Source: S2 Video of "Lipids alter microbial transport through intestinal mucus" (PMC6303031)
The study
The authors film and track Escherichia coli in buffer or in pig small-intestinal mucus, with or without a model "fed state" intestinal medium (maleate buffer, bile salt, lecithin, soybean oil, oleate and monoglyceride), and measure swimming speed and track linearity.

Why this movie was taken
It is the fed-state condition in maleate buffer, without mucus. E. coli MG1655 expressing GFP were incubated for 30 min at 37°C in fed state medium, then dosed into maleate buffer in a well slide. Single panel, widefield fluorescence, 40x, shown in grey: bright spots are GFP signal. The lipid dye is described only for other movies, so lipid droplets are probably unlabelled here. Coloured markers and lines are software-drawn trajectories overlaid on the image; different colours probably just separate individual tracks. The field is a cropped region of about 220 x 206 pixels; no scale bar or clock is visible. Recording is stated as 30 frames per s for 20 s, but the file has 286 frames, so the exact frame interval is unsure.

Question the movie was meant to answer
How do individual bacteria move in this medium, and what are the speed and shape of their paths?

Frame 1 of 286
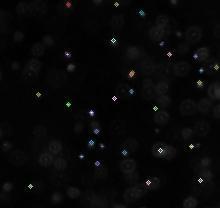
Each bright spot is probably a single E. coli MG1655 cell, lit by its own cytoplasmic GFP, which reports where the cell is but not whether its flagella are turning. From other work, E. coli swims with several helical flagella driven by rotary motors that run on the proton motive force. Counterclockwise rotation bundles the filaments and pushes the cell through a fairly straight run. When one or more motors switch to clockwise, the bundle loosens and the cell tumbles into a new direction. At this scale water is viscous enough that a cell stops almost at once when its motors stop, leaving only Brownian jiggle and any fluid drift.

These cells spent 30 min with bile salt and lipids before entering mucus-free buffer. Bile salts can stress membranes, and lipid droplets or mixed micelles might bind cells or obstruct them, so the paths will test whether propulsion survives without a mucus mesh.

At the start, the population is mostly dispersed as separate cells, with a few close neighbours but no large clump. Many faint discs and rings are probably cells above or below the focal plane, so the bacteria occupy a depth of fluid. The tracking markers have no trails yet, so swimmers cannot be told from passive cells.

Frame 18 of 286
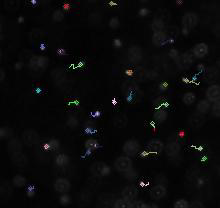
Many bacteria already move in a directed way, probably by weak flagellar swimming. More than half of the cells followed through most of this interval travel farther than Brownian jiggling should carry them. Even so, the farthest-travelling tracked bacteria advance only about two to three spot widths, and several paths are short or kinked. From other work, E. coli MG1655 in maleate buffer swam at a median of about 12 micrometres per second (PMC6030187), roughly six body lengths per second. These cells look slow beside that, but the unsure frame interval and missing scale prevent a direct comparison. Neighbouring cells move in opposite directions, which argues against bulk flow as the main cause.

One cell below the centre keeps a nearly straight leftward course at an even pace, too far for diffusion alone. Others, including one near the centre, mostly jiggle in place, as Brownian motion would produce. Bile salts may have weakened the proton motive force or lipid may be loading the cells, but these paths cannot tell which.

Cells also change depth: one tracked bacterium in the upper centre blurs and loses its track, while others sharpen and gain one. Some paths are therefore cut short, and fast swimmers could be missed.

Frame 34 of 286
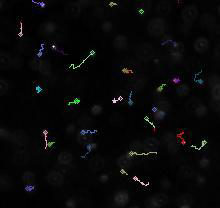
Directed motion, probably weak flagellar swimming, continues in about half of the tracked bacteria, while the rest stay within what diffusion could produce. The leftward cell below the centre has nearly doubled its net displacement in about twice the time, as propulsion predicts; Brownian spread would typically grow only with the square root of time. In the upper left, one cell leaves its earlier kinked path for a straight course of about three spot widths, the fastest stretch so far and probably a slow run. Two cells along the left side travel in opposite directions, which again argues against shared drift. Others stay local: one left of centre jiggles, one at the right zigzags, and one right of centre doubles back.

Motility is therefore uneven between cells. The bacteria may differ in motor power or lipid load, but GFP cannot show either.

One lost track at the right probably resumes under a new label at the same cell, so some paths understate persistence.

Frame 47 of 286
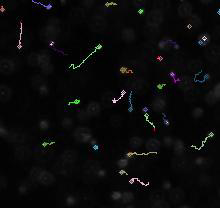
Weak, intermittent propulsion now fits better than steady swimming, because individual cells change pace and direction. The leftward cell below the centre, earlier a clear swimmer, stops abruptly after a straight course of more than four spot widths. That course was too long and straight for a lucky diffusive stretch, so its motors may have slowed or it may now be moving in depth.

Further evidence comes from the upper-left cell, which nearly doubles its path along an almost straight line, and from the cell to its right, which extends its straight course without turning. At the right, another cell keeps a new heading after a sharp bend. That could be a tumble followed by a run, but the flagella are not visible.

Near the centre, one cell leaves its jiggling spot while its neighbour moves the opposite way, again arguing against shared flow. The cell left of centre barely shifts, so it is probably not swimming at present. Several tracks end, leaving longer-term persistence unknown for those bacteria.

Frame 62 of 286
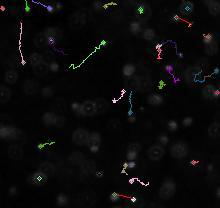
Only a few bacteria keep up directed motion, which is probably weak, intermittent flagellar propulsion. The upper-left cell continues at about its earlier pace with only a slight bend, so it remains the best candidate swimmer. The cell to its right advances briefly, then stalls. At the right, the bacterium with the looping path moves outward, as reorientation followed by a slow run would look, although diffusion could also produce it. By contrast, a cell right of centre keeps jiggling locally, and the one at the lower centre scarcely moves.

Depth motion also shapes these paths: a bright cell right of centre shifts slightly, blurs and loses its track. Brownian motion, settling or swimming out of the focal plane could each cause this.

The long straight segment near the bottom is probably not a sprint. It appears as one abrupt jump while a blurred cell remains at its origin, suggesting that tracking joined two bacteria. Counting it would inflate both speed and linearity.

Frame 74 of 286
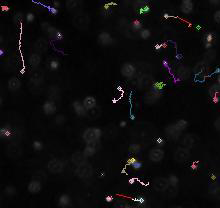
A few cells are still making slow directed progress, probably by weak flagellar thrust, while others stay where they are. The upper-left cell adds more than a spot width at roughly its earlier pace, and its heading bends slightly. A cell near the upper right moves about as far in a steady leftward glide. The curving cell in the upper left swings away from its earlier heading, which could be a tumble or rotational diffusion, since Brownian torque also turns slow swimmers. The jiggling cell right of centre and the one at the lower centre remain local, as non-motile cells would.

The diagonal cell that had stalled now blurs in place and loses its track, so its apparent stop may have been motion in depth rather than motor failure.

Near the bottom, two cells move apart from the ends of the long straight segment, supporting my reading that tracking had joined separate bacteria. A similar false jump appears briefly at the upper right.

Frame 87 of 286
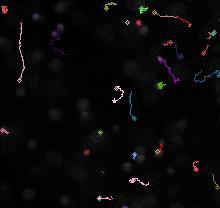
A few bacteria keep making directed progress, most likely from weak flagellar thrust, and the best candidate now changes course without losing speed. The upper-left cell reverses its sideways drift but still advances more than a spot width. From other work, a full tumble usually turns a cell more sharply, so this bend could be a partial tumble or rotational diffusion. The upper-right cell keeps gliding leftward and begins to curve, while the cell near the bottom continues nearly straight leftward, slowing toward the end.

At the right edge, two neighbours separate in opposite directions, again arguing against shared flow. The jiggling cell right of centre stays local, as does the cell just below the centre, whose earlier directed path has now nearly stopped.

At the lower right, a track hops between two blurred neighbours that were both already present. That sudden step is probably a tracking error rather than a burst of swimming.

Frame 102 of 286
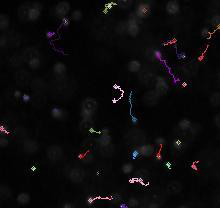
Weak, uneven propulsion still fits best, but depth motion is now removing the most informative swimmers. The upper-left cell keeps its heading for more than another spot width, then fades and loses its track beside a blurred neighbour. It probably left the focal plane rather than lost motor power, so its path records only part of a longer run.

The cell near the bottom, which seemed to be slowing, advances about another spot width leftward, so that slowdown was not a lasting stop. A pause in thrust, depth motion or Brownian noise could each explain it. Left of the lower centre, two bacteria that had barely moved now make short leftward advances, too brief to separate slow swimming from diffusion.

In the upper left, two close cells move apart in opposite directions, which again argues against shared flow. The jiggling cell right of centre blurs in place and loses its track, while the one just below the centre stays put, as passive cells would.

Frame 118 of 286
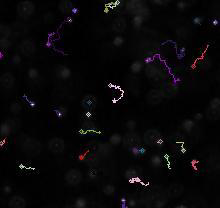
Slow directed movement, probably weak flagellar thrust, continues in a similar share of the tracked bacteria as before. The upper-left swimmer gives the best evidence: although untracked, it remains as a fading spot and moves about two more spot widths downward at its former pace, so it left focus while still swimming. At the far left, one cell glides almost straight left for nearly two spot widths while another above it moves down and to the right, so shared flow is again unlikely.

Heading changes are the clearest new feature. The upper-right cell with the long diagonal path turns sharply and keeps advancing, and a cell at the lower right makes a near right-angle turn. Either could be a tumble, or Brownian rotation of a slow swimmer.

The bottom leftward cell adds about a spot width, then blurs and loses its track, as does the cell below the centre with the long downward path. Both probably changed depth. The jiggling cell just below the centre nears a blurred neighbour and its track is replaced, probably an identity mix-up rather than new motility.

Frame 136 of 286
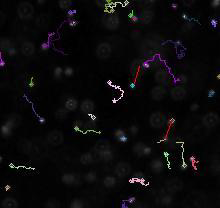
Weak flagellar thrust, lasting longer than a brief lucky diffusive stretch, is now the better explanation for several bacteria. The left-side cell travels about three spot widths down and to the right at a fairly even pace, and the lower-right cell that made the near right-angle turn holds its new heading for over two spot widths, slowing toward the end. The bottom-left cell glides leftward meanwhile, so shared flow is again unlikely.

A neighbour of the left-side cell drifts steadily up and to the right while blurring into a ring. Its track ends but the cell keeps going, which shows that lost tracks need not mean stalled motors. The diagonal upper-right cell slows after its turn, and the looping lower-centre cell stays local, as a passive cell would.

Two sudden straight segments are probably tracking errors: the lower-right one lands on a blurred cell that was already there, and the marker ending the other barely moves afterward.

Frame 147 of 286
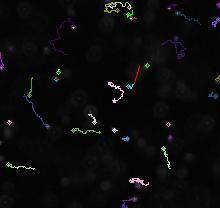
Weak, uneven propulsion continues, and the clearest new candidate swimmer is the upper of the two tracked cells at the left. It moves nearly two spot widths straight down at a fairly even pace, which probably reflects slow flagellar thrust. Its neighbour below keeps its down-and-right heading for more than another spot width. Meanwhile a lower-right cell climbs about one spot width and the cell near the upper right moves up and left, so shared flow remains unlikely.

Other bacteria lose pace. The bottom-left glider slows, and the diagonal upper-right cell barely moves. Its track is replaced at the same spot, so the stop is real in the image plane, though motor slowing and motion in depth remain indistinguishable. The cell that made the near right-angle turn blurs out of focus and loses its track.

The lower-right false jump is now well supported as a tracking error: separate blurred cells persist at both its ends, and each later gains its own marker.

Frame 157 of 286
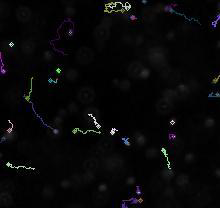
Weak propulsion continues in a few bacteria, most clearly in the left-side cell, which travels another spot width or more. Its path bends gradually from downward toward rightward without a stop, which fits a slow run turned by Brownian rotation better than an abrupt tumble. The cell near the upper right keeps moving up and left, while one in the upper left moves leftward as its close neighbour stays put, so shared flow remains unlikely.

The upper of the two left-side cells slows sharply and veers, so calling it the clearest new swimmer overstated the evidence. The bottom-left glider and the lower-right climber also nearly stall, as intermittent thrust or motion in depth could produce.

Several cells around the centre, and the looping one near the bottom, lose their tracks within a few frames. Blurred spots remain close to most of their last positions, so these bacteria probably changed depth rather than darted away.

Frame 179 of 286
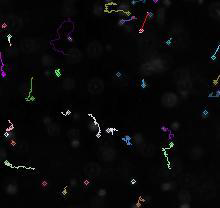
A few bacteria still sustain weak, probably flagellar thrust, and the left-side cell remains the strongest example. It advances about three more spot widths down and to the right at an even pace, then loses its track, but a blurred cell lies just ahead on the same heading. It has therefore probably tilted out of focus rather than stopped. A cell near the right edge also glides down and left for about two spot widths.

Near the top, a bacterium that had been almost still moves leftward by nearly two spot widths. Its motors may have regained thrust, though diffusion or a change in depth could look similar. The lower-right climber turns sharply rightward, advances briefly and stalls, as after a tumble or Brownian reorientation. Its neighbour creeps up and left. The cells just right of the centre path stay local, probably passive.

The sudden straight segment near the top is probably a tracking error, because a faint spot already lay near its endpoint.

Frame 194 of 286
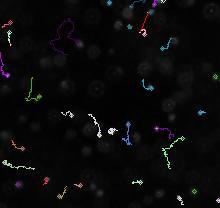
Weak, intermittent flagellar thrust is still the best reading, and it now appears in a cell I had called passive. The lower-centre bacterium that had only jiggled leaves its tangle and climbs almost straight for about two spot widths at a fairly even pace, so jiggling in place does not prove that motors are dead. Thrust may have resumed, or the cell body may have swung into the image plane. The lower-right climber likewise resumes its rightward course for about two spot widths, so its stall was only a pause.

The neighbour above it creeps left as it advances, again arguing against shared flow. At the left, one cell keeps its new rightward heading after a sharp turn, which could be a tumble or Brownian rotation. The cell just right of centre stays local.

An upper-left cell starts a straight downward course, then loses its track as a blurred spot appears at its last position, probably by changing depth.

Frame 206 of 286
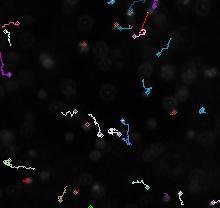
Weak, intermittent propulsion persists, with paths changing pace and heading rather than settling into long runs. The lower-centre climber slows sharply and veers left, which could be a tumble, fading thrust or Brownian rotation. Beside it, the tangled cell just right of centre, which I had called probably passive, moves rightward by about a spot width. That is too brief to prove swimming, but it weakens my earlier label. Near the top, two neighbours glide left while a cell at the upper left advances right, so shared flow is again unlikely.

Depth motion again cuts tracks short. The lower-right climber and its neighbour blur and lose their tracks almost together. The climber's faint spot keeps advancing along its old heading by roughly a spot width, so its motility outlasts its recorded path. The neighbour's shifts only slightly. The looping upper-left cell is relabelled in place, so the software splits one bacterium's history and hides how tortuous its path was.

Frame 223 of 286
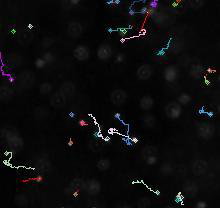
Weak flagellar thrust has probably resumed in the tangled cell just right of centre, which I had called probably passive. It now travels nearly three spot widths right and slightly down along an almost straight path at an even pace. Like the lower-centre climber before it, it shows that looping in place need not mean dead motors. That climber now creeps up and left by about a spot width, so its slowdown was not a complete stop. At the right, another cell that had looped in place also leaves its tangle and glides rightward by about a spot width without any jump, so it too has probably resumed slow swimming.

Slow directed movement appears elsewhere in opposing directions: a bottom-left cell glides right while one near the top continues left, again arguing against shared flow. At the far left, a cell climbs and then hooks sharply left, as a tumble or Brownian rotation could produce.

A cell right of centre blurs and loses its track, probably by changing depth. The bacterium left of centre fades and is probably relabelled nearby, splitting its path.

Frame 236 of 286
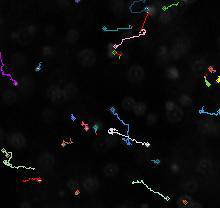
About half of the tracked bacteria now travel farther than diffusion should carry them, and weak flagellar thrust remains the likely cause. The formerly tangled cell just right of centre holds its rightward, slightly downward course for nearly two more spot widths at an even pace, supporting resumed propulsion. The lower-right cell below it also keeps its heading for nearly two spot widths, and the right-hand cell that had left its tangle glides on to the right until it nears the edge of view. The lower-centre climber instead pauses, then advances up and left again, as intermittent thrust could produce.

Near the top, three cells move leftward along different headings while the far-left cell continues down and right, so shared flow remains unlikely. The bottom-left glider, however, almost stalls.

The cell on the kinked path left of centre loses its track, but a blurred spot remains at its last position, so it probably changed depth. At the lower right, the jiggling cell blurs and is relabelled nearly in place. A sudden leftward step near the top probably joins the track to a blurred neighbour that was already present.

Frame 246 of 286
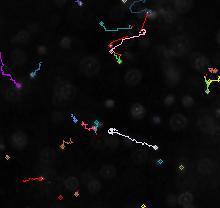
Weak flagellar thrust remains the best explanation for the formerly tangled cell just right of centre. It extends its rightward, slightly downward course by more than a spot width at a steady pace and without a sharp turn. From other work, Brownian rotation should gradually bend a small swimmer's path, so this near-straight course suggests either lasting thrust or some luck in heading.

The lower-centre climber also advances upward by about a spot width, then loses its track with a blurred cell at its last position, so depth motion, not stopping, probably ends its record. Near the top, one cell continues down and left as the cell below it turns down and right, again arguing against shared flow. The bottom-left glider still barely moves.

Left of centre, one bacterium moves right until it overlaps its neighbour; this brief approach cannot show adhesion. The lower-right cell's sudden rightward segment lands on the blurred neighbour already there, so it is probably a tracking error.

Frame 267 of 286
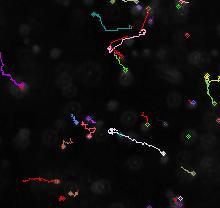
Weak, intermittent flagellar thrust continues, and the bottom-left glider supports it best. After almost stalling, this cell glides rightward again by more than two spot widths at a fairly even pace, so its stall was probably a pause in thrust or a spell of motion in depth. A neighbour just below it moves left, again arguing against shared flow, even though several other swimmers now head down and right. Among these, a lower-right cell travels about two spot widths on a nearly straight path.

The formerly tangled cell right of centre keeps its heading at first, then slows markedly, so its steady run was not lasting. Near the top, one cell moves up and left while the cell below it goes down and right.

Left of centre, the cell that overlapped its neighbour turns sharply down and left, while the neighbour, relabelled in place, drifts up and left. Their separation argues against lasting adhesion; the turn could be a tumble or Brownian reorientation.

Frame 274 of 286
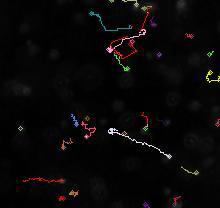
Weak flagellar thrust still drives a few bacteria. The formerly tangled cell right of centre advances about another spot width on the same rightward, downward heading, so its recent slowing was a brief lull rather than the end of its run, as I had implied. The bottom-left glider continues nearly straight right by about as much, while a cell at the top, relabelled at its last position, moves left by a similar distance; shared flow is again unlikely. The lower-right swimmer slows and bends slightly upward, which Brownian rotation or fading thrust could produce.

Several tracks end without a visible departure. The far-left cell, the short-path cell at the right and the descending cell at the right edge, briefly relabelled in place, all leave blurred spots near their last positions, so they probably changed depth.

The sharp, straight zigzag in the upper centre is probably a tracking error: faint cells already lay near its corners, so it should not count as fast swimming.

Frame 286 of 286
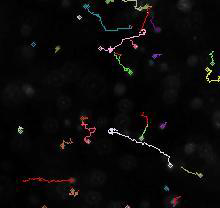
Weak, intermittent flagellar thrust remains the best reading, and one of the movie's longest runs now changes direction. The formerly tangled cell right of centre pauses briefly, swings from its rightward heading to straight down and advances about another spot width. The turn takes only a few frames and could be a tumble, though Brownian rotation during the pause would look similar.

The bottom-left glider continues right at a fairly even pace, while cells near the top move left and up-left, so shared flow is again unlikely. The lower-right swimmer bends back downward, so its upward turn was only brief. The zigzag track in the upper centre disappears within a few frames, consistent with a tracking error.

Overall, many bacteria remain motile after fed-state exposure, but their paths are slow, uneven and often cut short by depth motion. With no unexposed cells in view, this movie alone cannot show whether bile salts or lipids weakened the motors or loaded the cells.

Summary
Each spot is probably one GFP-expressing *E. coli*. From other work, rotary flagellar motors push such cells through runs broken by tumbles, while Brownian motion jiggles and turns them. Elapsed time is uncertain: about 9.5 s at 30 frames per s, or 20 s if the file spans the full recording. The second is more likely, because companion movies labelled 20 s also hold far fewer than 600 frames.

From the first frames, about half of the tracked cells travelled farther than diffusion should carry them, probably by weak flagellar thrust, while others jiggled. The upper-left cell made the longest run: about eleven spot widths between frames 20 and 101, then about two more as a fading, untracked spot by frame 118. Between frames 118 and 179, other cells glided, turned or stalled, notably the left-side cell heading down and right. From frame 194, at least three cells that had only jiggled began directed movement. One near the centre then covered about ten spot widths by frame 286, with a lull and a final turn. Many tracks ended as cells changed depth. The population has almost no mean drift and neighbours move independently, so shared flow is not what carries these cells.

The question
The movie answers this partly. It shows mixed behaviour: among bacteria tracked for 40 frames or more, about two thirds spread faster than diffusion, and the rest are compatible with jiggling. Path shapes range from tangles (right of centre, frame 74) to hooks and nearly straight runs (upper left, frame 74; centre and bottom left, frame 286). The longest runs average roughly 2–4 spot widths per second, depending on the frame interval. Without a scale bar I cannot give micrometres per second.

Abrupt straight segments, as near the bottom in frame 74 and the centre in frame 147, probably join different cells and would inflate speed and linearity. Depth loss shortens tracks, and fast swimmers may be missed. In the companion movie of unexposed cells in buffer, tracks are also slow and uneven, on top of a steady sideways drift. With that drift removed, unexposed cells move only slightly faster and straighter per frame, by roughly a quarter in speed. Slow paths here are therefore not by themselves a sign of fed-state damage, and one movie per condition cannot establish an effect.

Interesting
1. Cells switch from local jiggling to directed travel (frames 194–223). Their motors may engage intermittently, perhaps as energy supply recovers after dilution from bile salts; a cell swinging from pointing along the optical axis into the image plane would look similar. The switch is fairly clear; its cause is a guess. Longer three-dimensional tracking with a membrane-potential dye and labelled flagella would test it, alongside a motor-paralysed (*motA*) strain.

2. Some swimmers bend gradually while others turn sharply (near frames 118 and 286). Sharp turns could be tumbles, and gentle bends Brownian rotation or partial unbundling. I am moderately sure the shapes differ, but not why. A smooth-swimming *cheY* mutant in the same medium should lose sharp turns if they are tumbles.

3. Cells stay mostly separate, and one overlapping pair near frame 246 parted by frame 267. In the companion movie with stained lipid, most cells move free of the large droplets and are no denser at their rims than elsewhere. Fed-state lipids therefore may not make cells strongly sticky in this buffer. Confidence is low to moderate, because overlap in the image need not be contact and lipid is probably unlabelled here. Two-colour three-dimensional imaging of lipid and bacteria, with unexposed controls, could measure contact duration and lipid loading.

